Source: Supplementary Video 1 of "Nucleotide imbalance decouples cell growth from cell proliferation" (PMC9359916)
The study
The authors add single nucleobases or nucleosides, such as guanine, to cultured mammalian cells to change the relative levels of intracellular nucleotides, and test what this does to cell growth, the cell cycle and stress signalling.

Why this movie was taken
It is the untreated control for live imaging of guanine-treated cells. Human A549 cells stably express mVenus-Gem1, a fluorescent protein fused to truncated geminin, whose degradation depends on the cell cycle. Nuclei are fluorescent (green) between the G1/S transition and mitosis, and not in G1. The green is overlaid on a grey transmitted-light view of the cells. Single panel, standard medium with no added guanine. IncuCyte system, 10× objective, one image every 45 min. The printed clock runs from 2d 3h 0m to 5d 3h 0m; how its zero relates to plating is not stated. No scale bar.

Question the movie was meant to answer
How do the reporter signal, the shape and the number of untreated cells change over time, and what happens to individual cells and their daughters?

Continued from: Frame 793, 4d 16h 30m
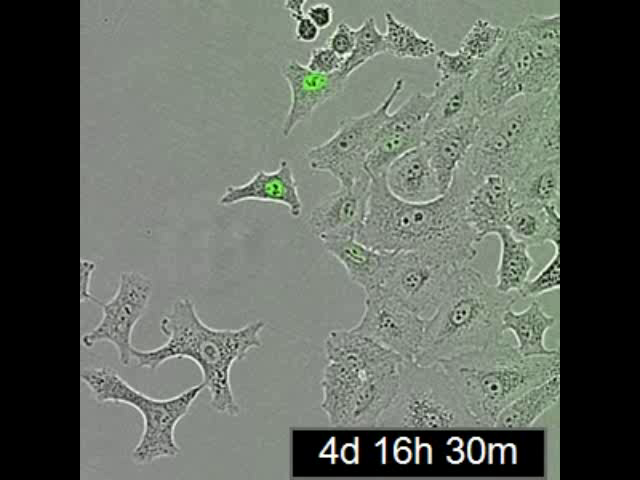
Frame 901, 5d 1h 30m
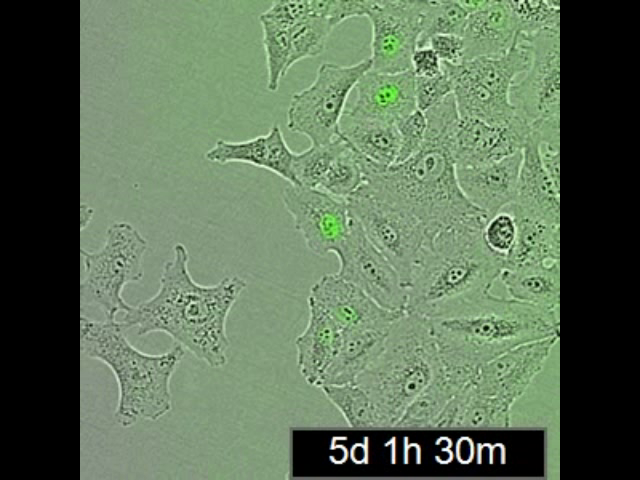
The sheet keeps cycling asynchronously: late cells finish the last wave while others complete a new S and G2. In the isolated cell, mVenus-Gem1 fills a contracted body at 4d 18h 0m and is gone from two rounded daughters by 18h 45m. They then respread within one spindle-shaped outline, so separation cannot be judged. The chain's lowest cell divides by 20h 15m, as does an unlabelled cell beside the large flat cell.

The cells faintly labelled at 16h 30m brighten steadily, supporting S-phase entry. By 5d 0h 45m the upper margin cell is two reporter-free daughters, about eight hours after it was first noted, while its lower neighbour and two central cells stay labelled. A third central cell, labelled from about 18h 0m, contracts with reporter throughout its body at 0h 45m and is two granular, unlabelled daughters by 1h 30m.

Two adjacent nuclei in the lower left broad group switch on in turn, probably entering S phase. In the upper group, among recent daughters, nuclei also light up at 22h 30m and 5d 0h 0m, before the background haze rises. A rounded, unlabelled cell is possibly mitotic. The distant branched cells touch and separate but do not divide.

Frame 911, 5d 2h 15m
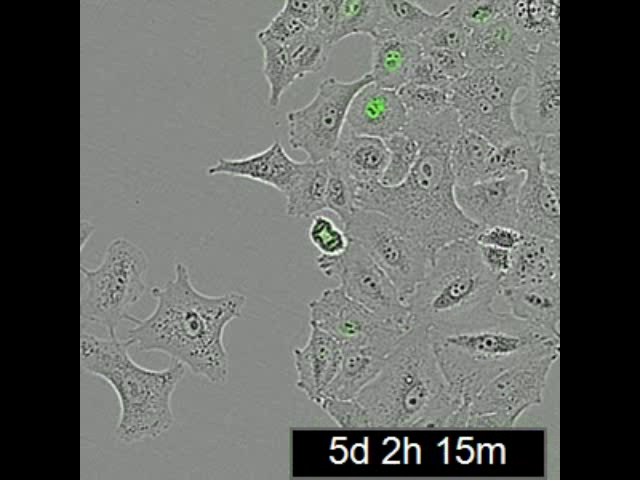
Mitosis continues at the sheet's free margin, where the lower margin cell has gone from flat with nuclear mVenus-Gem1 to rounded and waisted within 45 minutes. Two dark bands near its ends, probably separating chromosome sets, and the pinched outline suggest anaphase with furrowing under way. Some reporter remains between them, so geminin destruction is probably incomplete; spreading out of the nucleus could also explain its dimness. Dark streaks on the dish below are probably retraction fibres left where it was attached. It was first faintly labelled about 10 hours earlier.

The rounded, unlabelled cell suspected of mitosis is now two compact daughters, confirming that call. The third central cell's granular daughters have flattened into the sheet, as adhesions re-form.

Two central nuclei stay bright although the haze has cleared, so they remain in S or G2. The lower left pair dims with that background, one nucleus becoming barely visible, which does not establish geminin loss. The distant branched cells do not divide.

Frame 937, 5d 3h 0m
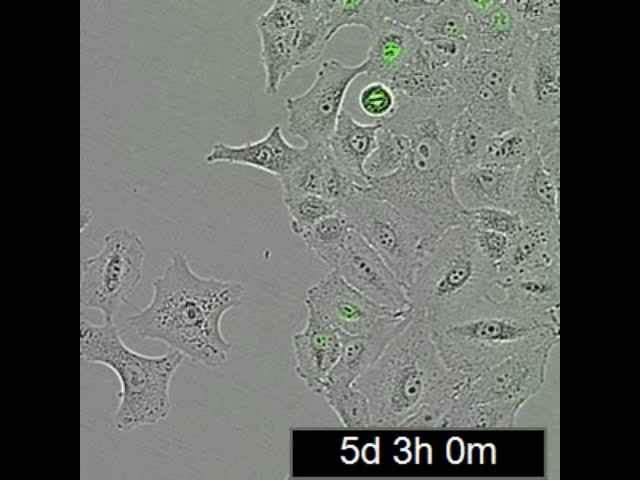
One central cell enters mitosis as the lower margin cell finishes, so the sheet is still proliferating asynchronously at the end of the recording. The margin cell, waisted at 5d 2h 15m, is now two flat daughters without visible mVenus-Gem1. This confirms the anaphase call and suggests APC/C cleared the remaining geminin fragment within 45 minutes, while the daughters rebuilt adhesions and spread over their mother's former ground.

The lower central cell has gone from flat with nuclear reporter to a sphere, with reporter on both sides of a metaphase-like bar. Nuclear envelope breakdown, rounding and chromosome alignment therefore fit within this interval. Its upper labelled neighbour stays flat, in S or G2.

Both nuclei of the lower left pair are distinct again, so their earlier dimming was not geminin loss. Upper-right nuclei also stand out more clearly while the background stays low, so these cells have probably entered S phase. The recent unlabelled daughters flatten, and the distant branched cells still do not divide.

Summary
Untreated A549 cells cycled without synchrony, with mVenus-Gem1 accumulating in S and G2 nuclei and disappearing around division, probably through APC/C-driven destruction. The first labelled cell divided between 2d 7h 30m and 8h 15m, and by 19h 30m every nucleus in view was dark. The broad group switched on between 3d 1h 30m and 10h 30m and divided between about 12h 45m and 20h 15m. Where it could be timed, the visibly labelled period lasted roughly 7 to 11 hours. The dark period between birth and relighting was 22 hours or more in the broad group's first generation, but often only 5 to 8 hours in cells that relit later.

Further rounds overlapped from 3d 12h 45m, and cells were still dividing at 5d 3h 0m. Mothers contracted or rounded as the reporter left the nucleus, and many daughters re-adhered within one or two images. Between divisions, cells migrated and made and broke contacts, probably through actin-driven protrusion and contraction. By 4d 16h 30m division and spreading, with some migration into view, had turned scattered cells into a nearly continuous sheet. Distant branched cells stayed outside it, and only one of them divided after 3d.

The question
For reporter-expressing cells the movie answers clearly; for the whole population, partly. Labelled cells repeatedly go from a flat cell with nuclear reporter, through contraction and mitosis, to two dark daughters that spread. 3d 18h 0m to 20h 15m shows this best. Many daughters later relight and divide; the spindle-shaped pair's progeny relight from about 4d 6h 0m and divide between 15h 45m and 20h 15m. About ten cells become roughly fifty (compare 2d 3h 0m and 5d 3h 0m), though movement across the field edges contributes. I saw no clear death, and the labelled cells followed through the movie went on to divide, but some of their daughters stayed dark and undivided to the end. Unlabelled dividing cells, shifting background, 45-minute sampling and three 90-minute gaps around midnight limit phase calls, and guanine's effect cannot be judged without the treated movie.

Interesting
Sisters can take opposite paths. The upper left broad cell lit up five to seven hours after birth and divided, whereas its sister stayed dark and undivided for 37 hours, to the end. The upper elongated cell's daughters did the same: one lit after six hours and divided, the other stayed dark and undivided for 38. Quiescence is likelier than silencing, since these dark sisters did not divide. p21 could explain it: replication damage in a mother can raise p21 in her daughters' G1 (PMC5364389), and p21-dependent quiescence is reported in TP53 wild-type lung cancer cells (PMC11876327). The difference is secure, the cause a guess. Lineage tracking with CDK2 and p21 reporters would test it.

Some cells divide without visible reporter, as in the branched edge cell at 3d 21h 0m to 21h 45m. Silencing, low expression or unusually efficient degradation could explain this. The divisions are secure, the cause unknown. Sorting dark cells, then measuring transgene mRNA and EdU incorporation, would separate these.

The distant branched cells cycle slowly, if at all. One, born by 2d 7h 30m, divided without visible reporter by 4d 3h 0m, about 43 hours later. Its sister had not divided after 67 hours, nor had the star-shaped cell in 72. They may be slowly cycling or quiescent, perhaps for lack of neighbours, but the large flat cell inside the sheet also never divided, which weakens that idea. Confidence is low, with so few cells. Longer imaging with Ki-67, p21 and EdU, across plating densities, would help.

